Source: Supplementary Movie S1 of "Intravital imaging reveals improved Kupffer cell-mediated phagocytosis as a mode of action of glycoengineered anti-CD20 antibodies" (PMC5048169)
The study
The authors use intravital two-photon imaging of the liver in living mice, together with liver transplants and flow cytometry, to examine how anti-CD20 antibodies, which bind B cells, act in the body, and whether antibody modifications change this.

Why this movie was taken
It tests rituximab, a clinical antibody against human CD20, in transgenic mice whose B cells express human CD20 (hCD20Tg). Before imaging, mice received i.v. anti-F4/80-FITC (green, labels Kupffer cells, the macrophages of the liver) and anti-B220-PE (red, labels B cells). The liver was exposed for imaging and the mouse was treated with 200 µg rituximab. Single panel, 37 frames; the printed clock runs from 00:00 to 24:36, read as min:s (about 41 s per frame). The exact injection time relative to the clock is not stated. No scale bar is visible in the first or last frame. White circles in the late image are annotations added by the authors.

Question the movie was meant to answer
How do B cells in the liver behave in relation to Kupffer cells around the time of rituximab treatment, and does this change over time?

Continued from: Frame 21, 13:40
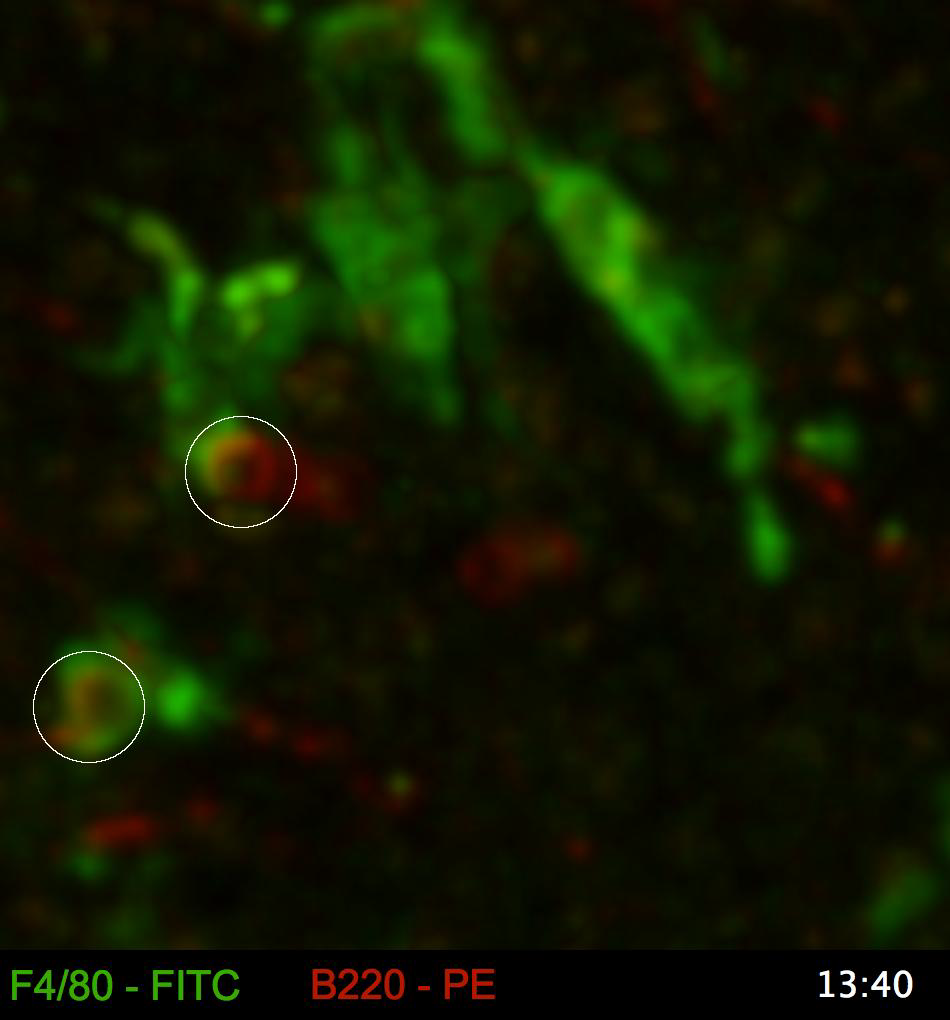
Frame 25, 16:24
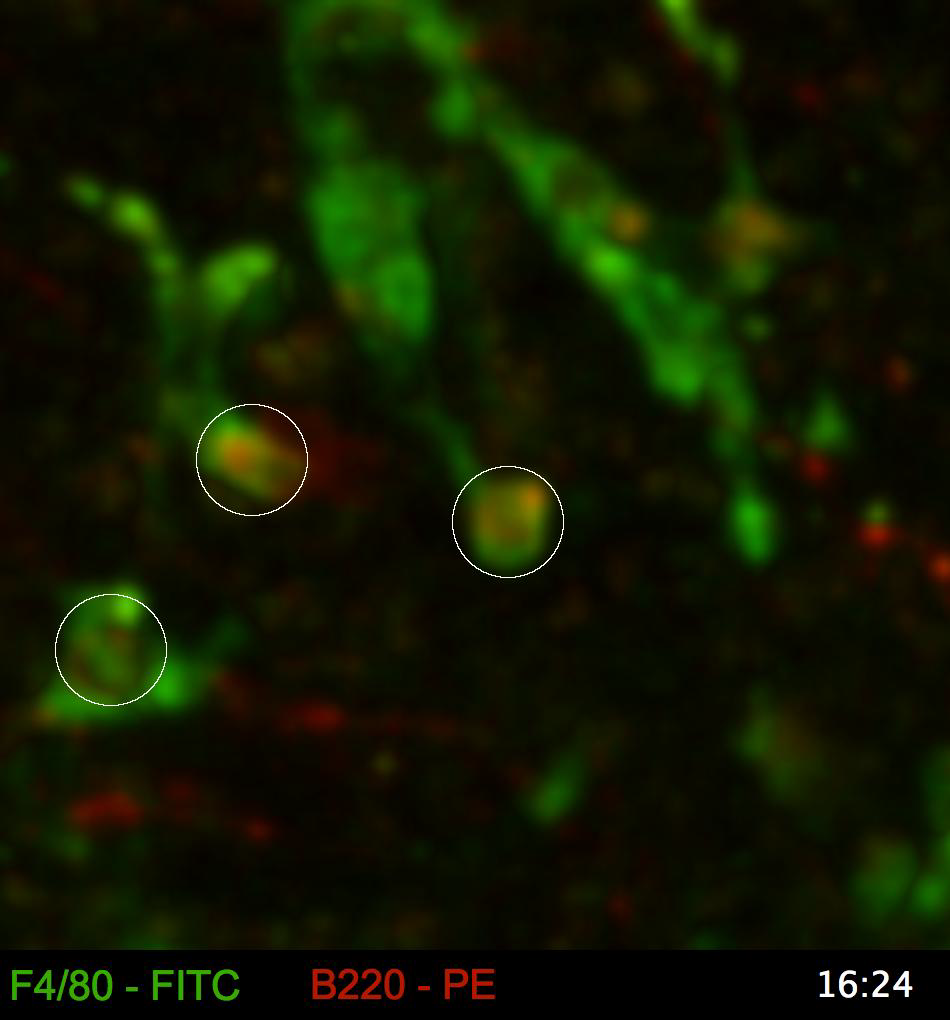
Kupffer cells are now wrapping B cells, the response expected if rituximab on CD20 triggers Fcγ receptors and actin-driven phagocytic cups. At the upper site, the one-sided F4/80 crescent covers about half the rim at 15:02 and spreads into a nearly closed ring by 15:43, then the two labels largely merge; the dim B220-positive neighbour stays outside. At the lower cluster, the F4/80 ring around the B cell thickens by 14:21, and its B220 then fades, through deeper uptake, quenching or a focus shift.

The clearest new event is near the central Kupffer cell. Thin processes approach the free B220-positive target at 14:21, which now looks like a round body with a tapered tail, so it may be one polarised B cell rather than a pair. In other work, rituximab gathers on such a tail, the uropod, which macrophages can seize [PMC3022012]. F4/80 overlaps the target at 15:02, and by 16:24 one rounded, double-positive body hangs from a process. Macrophage membrane goes from touching it to surrounding it in about 80 s, although without depth, sealing is unproven and extensive trogocytosis remains possible.

This target, free at 13:40, shows that new contacts do form.

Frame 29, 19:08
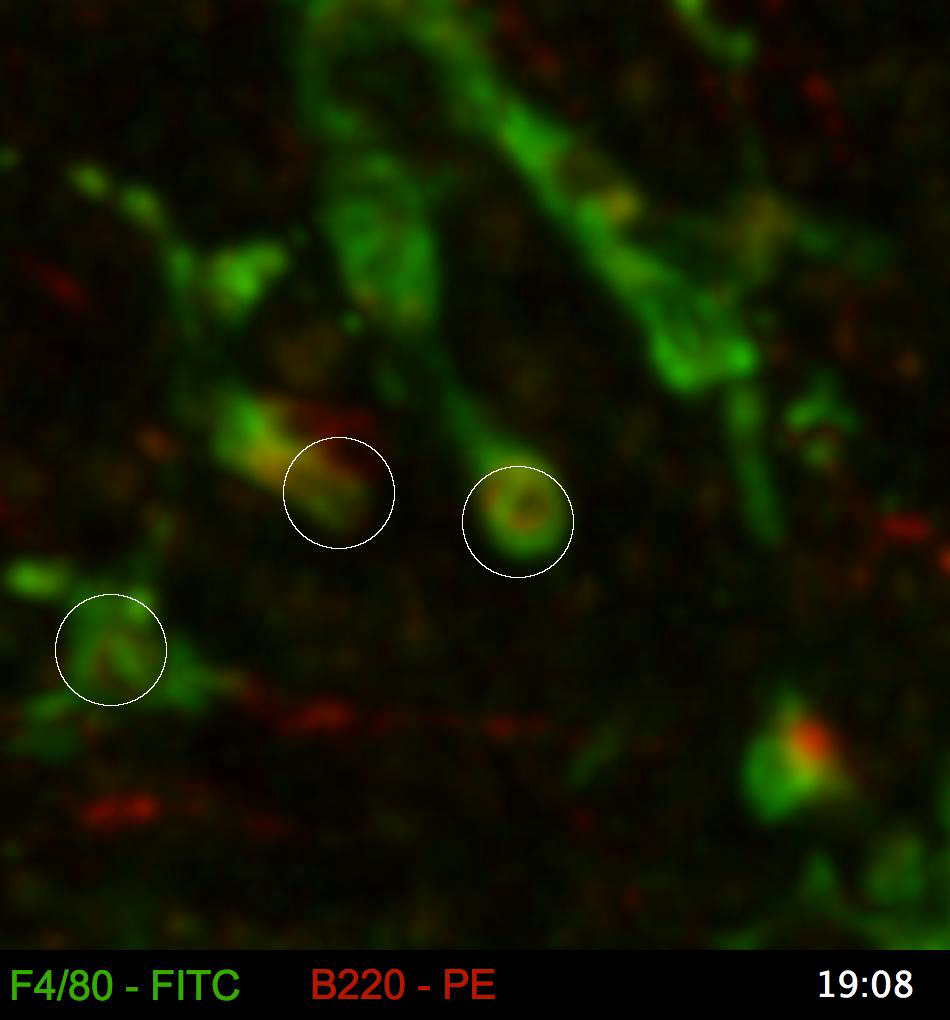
Kupffer cells hold all three targets, but uptake is advancing unevenly. The central Kupffer cell completes the clearest wrap: between 17:46 and 19:08 its mixed signal resolves into a B220 ring inside an F4/80 ring, while the process leading to it thickens. This fits a B cell inside a phagocytic cup or new phagosome at the process tip, probably with more macrophage membrane and cytoplasm following it. B220 on the target's rim means it is not yet visibly broken down.

At the upper site, the double-labelled body lengthens and by 19:08 extends along the dim B220 neighbour that already adjoined it. It was therefore less securely enclosed than I inferred at 16:24; the macrophage may be extending over the neighbour, or pulling on a deformable B cell. The lower target stays surrounded, with weak B220.

An uncircled Kupffer cell now cups a strongly B220-positive cell. Its position matches the one that held the first B cell before treatment. F4/80 and B220 brighten there together from about 15:43, already touching, so the pair is more likely coming into focus than forming in view; when this capture began was not seen.

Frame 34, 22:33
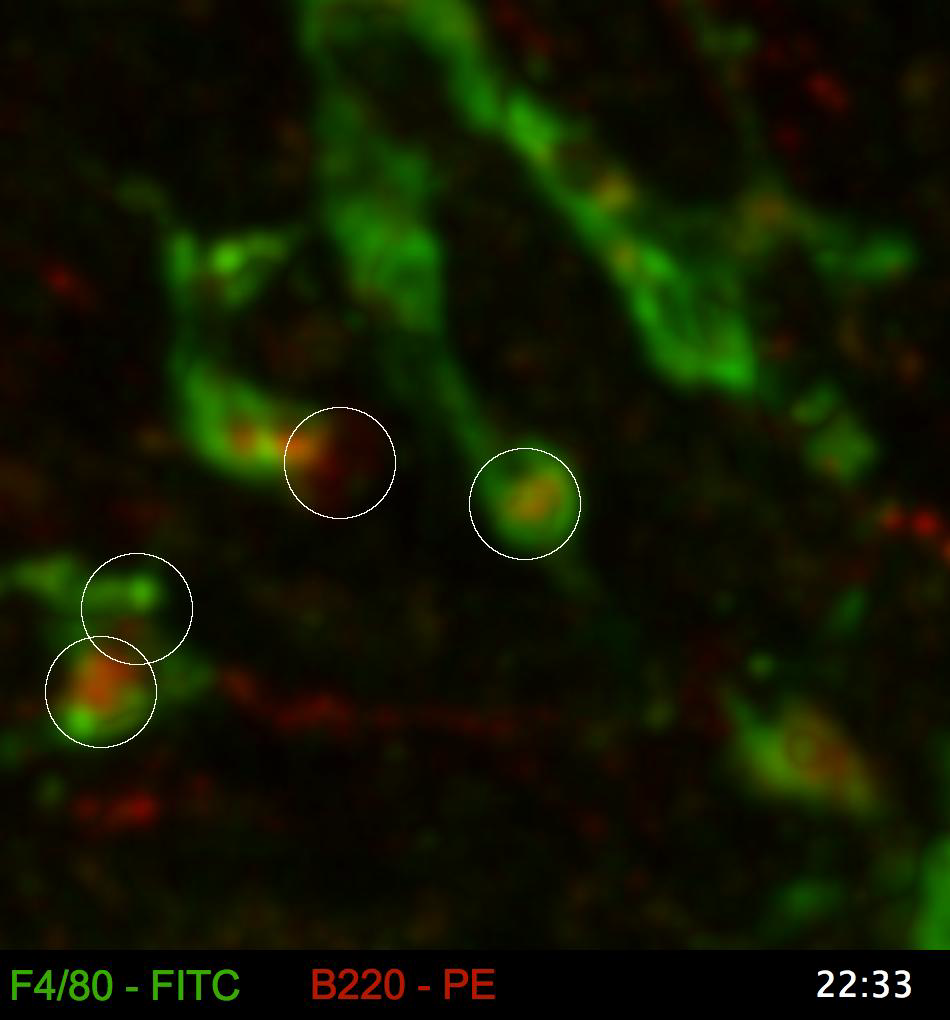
Kupffer cells keep capturing B cells while handling earlier ones. At the lower cluster, a strongly B220-positive cell is first seen at 20:30 beside the target already held there, with F4/80 already over its near side. F4/80 extends around nearly all of it by 21:11 and closes and brightens by 21:52, so wrapping takes about 80 s. Blood probably delivered it and rituximab-Fcγ receptor binding probably held it, though crawling in from another plane is possible.

The central Kupffer cell's target changes from a B220 ring to a compact central patch inside a thicker F4/80 rim by 22:33, which supports internalisation; a focus shift could contribute. At the uncircled Kupffer cell, the strongest B220 lies at one end at 19:49 and at the other by 21:11, then dims and spreads through the mixed body. Uptake, a second target or a focus change could explain this. A dim B220-positive body also waits on its free side from 20:30 to 21:52, but is not clear there at 22:33.

The upper site differs: dim B220 remains outside the macrophage, while brighter B220 gathers at the contact and inside the F4/80-positive body. This could be trogocytosis or two targets at different stages, so my earlier near-closed ring was not proof of whole-cell engulfment.

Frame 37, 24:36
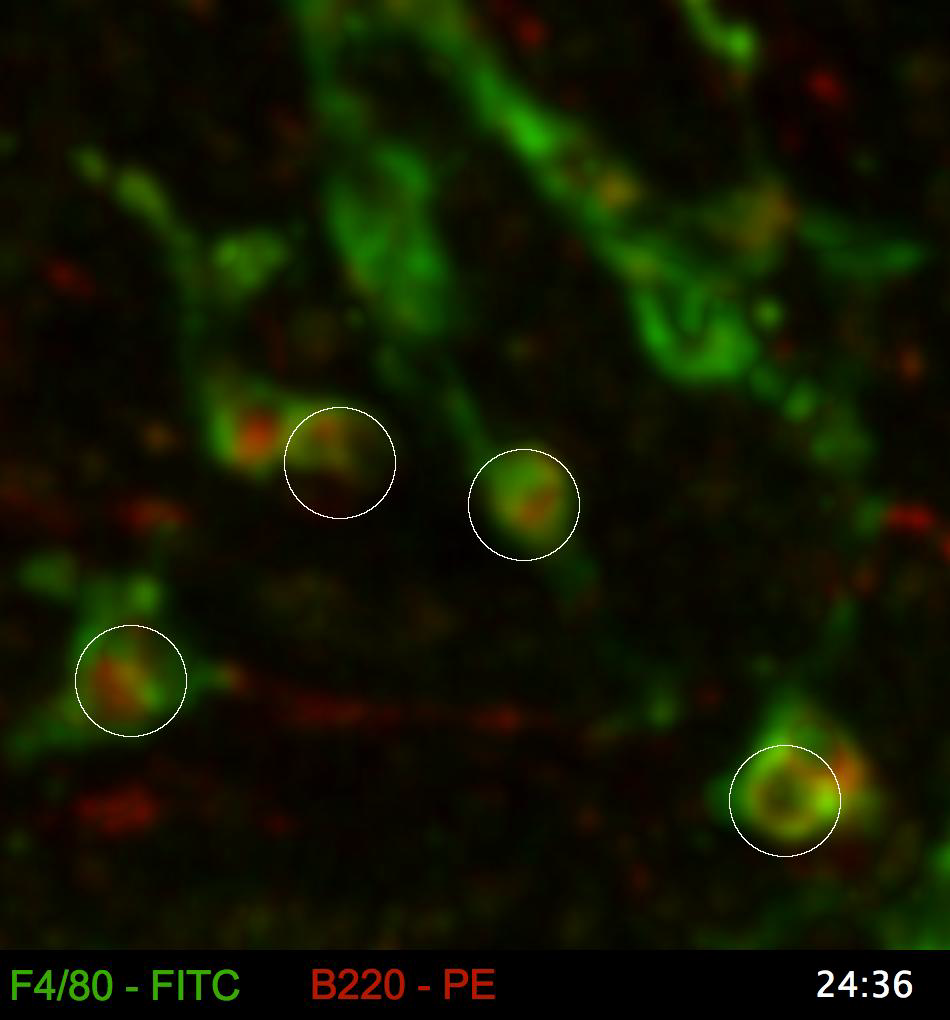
A Kupffer cell now wraps another B cell while B220 from an earlier target still lies against or within it, so one meal does not seem to stop it feeding. The newcomer is clear beside the uncircled Kupffer cell at 23:14, where the dim B220-positive body waited until 21:52, and may be that same cell. F4/80 covers its near side and its far side shows only B220. F4/80 closes to a ring by 23:55, and by 24:36 a bright double-labelled ring surrounds the cell's unlabelled interior. The target also moves about half a cell diameter toward the macrophage, as expected if rituximab-engaged Fcγ receptors drive actin to extend the cup and pull it in. Sealing above and below is unproven.

At the upper site, a B220-rich spot at the contact with the dim neighbour moves inward and joins the one inside the macrophage, forming one compact patch by 24:36 while F4/80 spreads over the neighbour. This fits piecemeal transfer, as macrophages take rituximab-coated membrane in culture [PMC3022012], but two targets at different stages remain possible. The central target and the newer lower one stay held with B220 present; the earlier lower target can no longer be told apart. Digestion is not shown.

Before the rituximab card, contacts stayed open and cells could leave; afterward, wrapping recurs at several Kupffer cells. That supports antibody-driven phagocytosis, though one field without a control antibody cannot prove it.

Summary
Kupffer cells line the liver sinusoids, where they can grip passing B cells. Rituximab should coat human CD20 and present its Fc to their Fcγ receptors, turning brief contact into phagocytosis. From 00:00 to 10:15, most likely before treatment, B cells paused, shifted and left. One kept its Kupffer contact until 05:28 and was gone by 08:53, and another B cell visited the same macrophage at 09:34. A second stayed beside its Kupffer cell from 01:22 to 10:15, with a brief gap at 02:44 and an open B220 rim. The rituximab card appears at 10:56. By 13:40 Kupffer cells pressed against or surrounded B cells at two sites of earlier contact. Between 15:02 and 16:24 the central Kupffer cell covered a target at its process tip, and B220 there became a compact patch inside F4/80 by 22:33. The lower cluster wrapped a newcomer between 20:30 and 21:52, and a fourth Kupffer cell, probably the one visited before treatment, closed a ring around a target from 23:14 to 24:36. At the upper site B220 may have been taken piecemeal. B220 persisted in most held targets, so digestion was not shown.

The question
The movie answers partly. Before the card, B cells contact Kupffer cells but stay outside them, and some leave (05:28–06:09, 08:12–08:53). Afterward, F4/80 repeatedly surrounds B220-positive targets at four sites (13:40–16:24, 20:30–21:52, 23:14–24:36), and no held target is seen to get away. Behaviour therefore changes from reversible contact to retention and wrapping, as expected of rituximab-driven phagocytosis. The movie does not establish sealed uptake, because there is no depth view, nor digestion or B cell death. It also lacks a control antibody or Fcγ receptor blockade, the injection time is uncertain, the focal plane shifts across the card, and one field holds few cells. The paper's companion movie with low-dose rituximab (0.4 µg) shows no wrapping, but only one clear cell-sized B220-positive body, in a single frame, so it is a weak control.

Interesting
First, B cells stayed for minutes before rituximab, one beside a Kupffer cell for almost nine. Normal adhesion may supply the first contact that rituximab then converts to uptake. Anti-B220 could itself tether cells, but in the companion GA101 movie, labelled with Fc-free Fab fragments, a B cell also stays at a Kupffer cell for over five minutes before the drug and then moves away, which argues against that. I am confident of the pausing and unsure of its cause. Imaging B cells with a genetic reporter, with and without integrin blockade, would test it.

Second, the central Kupffer cell seemed to take its target at the tip of a thin process, which later thickened. Processes may act as capture arms that widen the cell's reach. I am moderately sure; fast z-stacks with an actin reporter would show whether a phagosome forms there and moves toward the cell body.

Third, the outcome may differ between targets. The central and newer lower B cells look wrapped whole, while at the upper site B220-rich spots moved into the macrophage as a dim neighbour stayed partly outside. Kupffer cells can tear fragments from crawling antibody-coated iNKT cells [PMC5585239], so nibbling and whole-cell uptake may coexist here. I am unsure; B cells carrying a cytoplasmic reporter and a pH-sensitive dye, with z-stacks, would separate membrane transfer from engulfment.

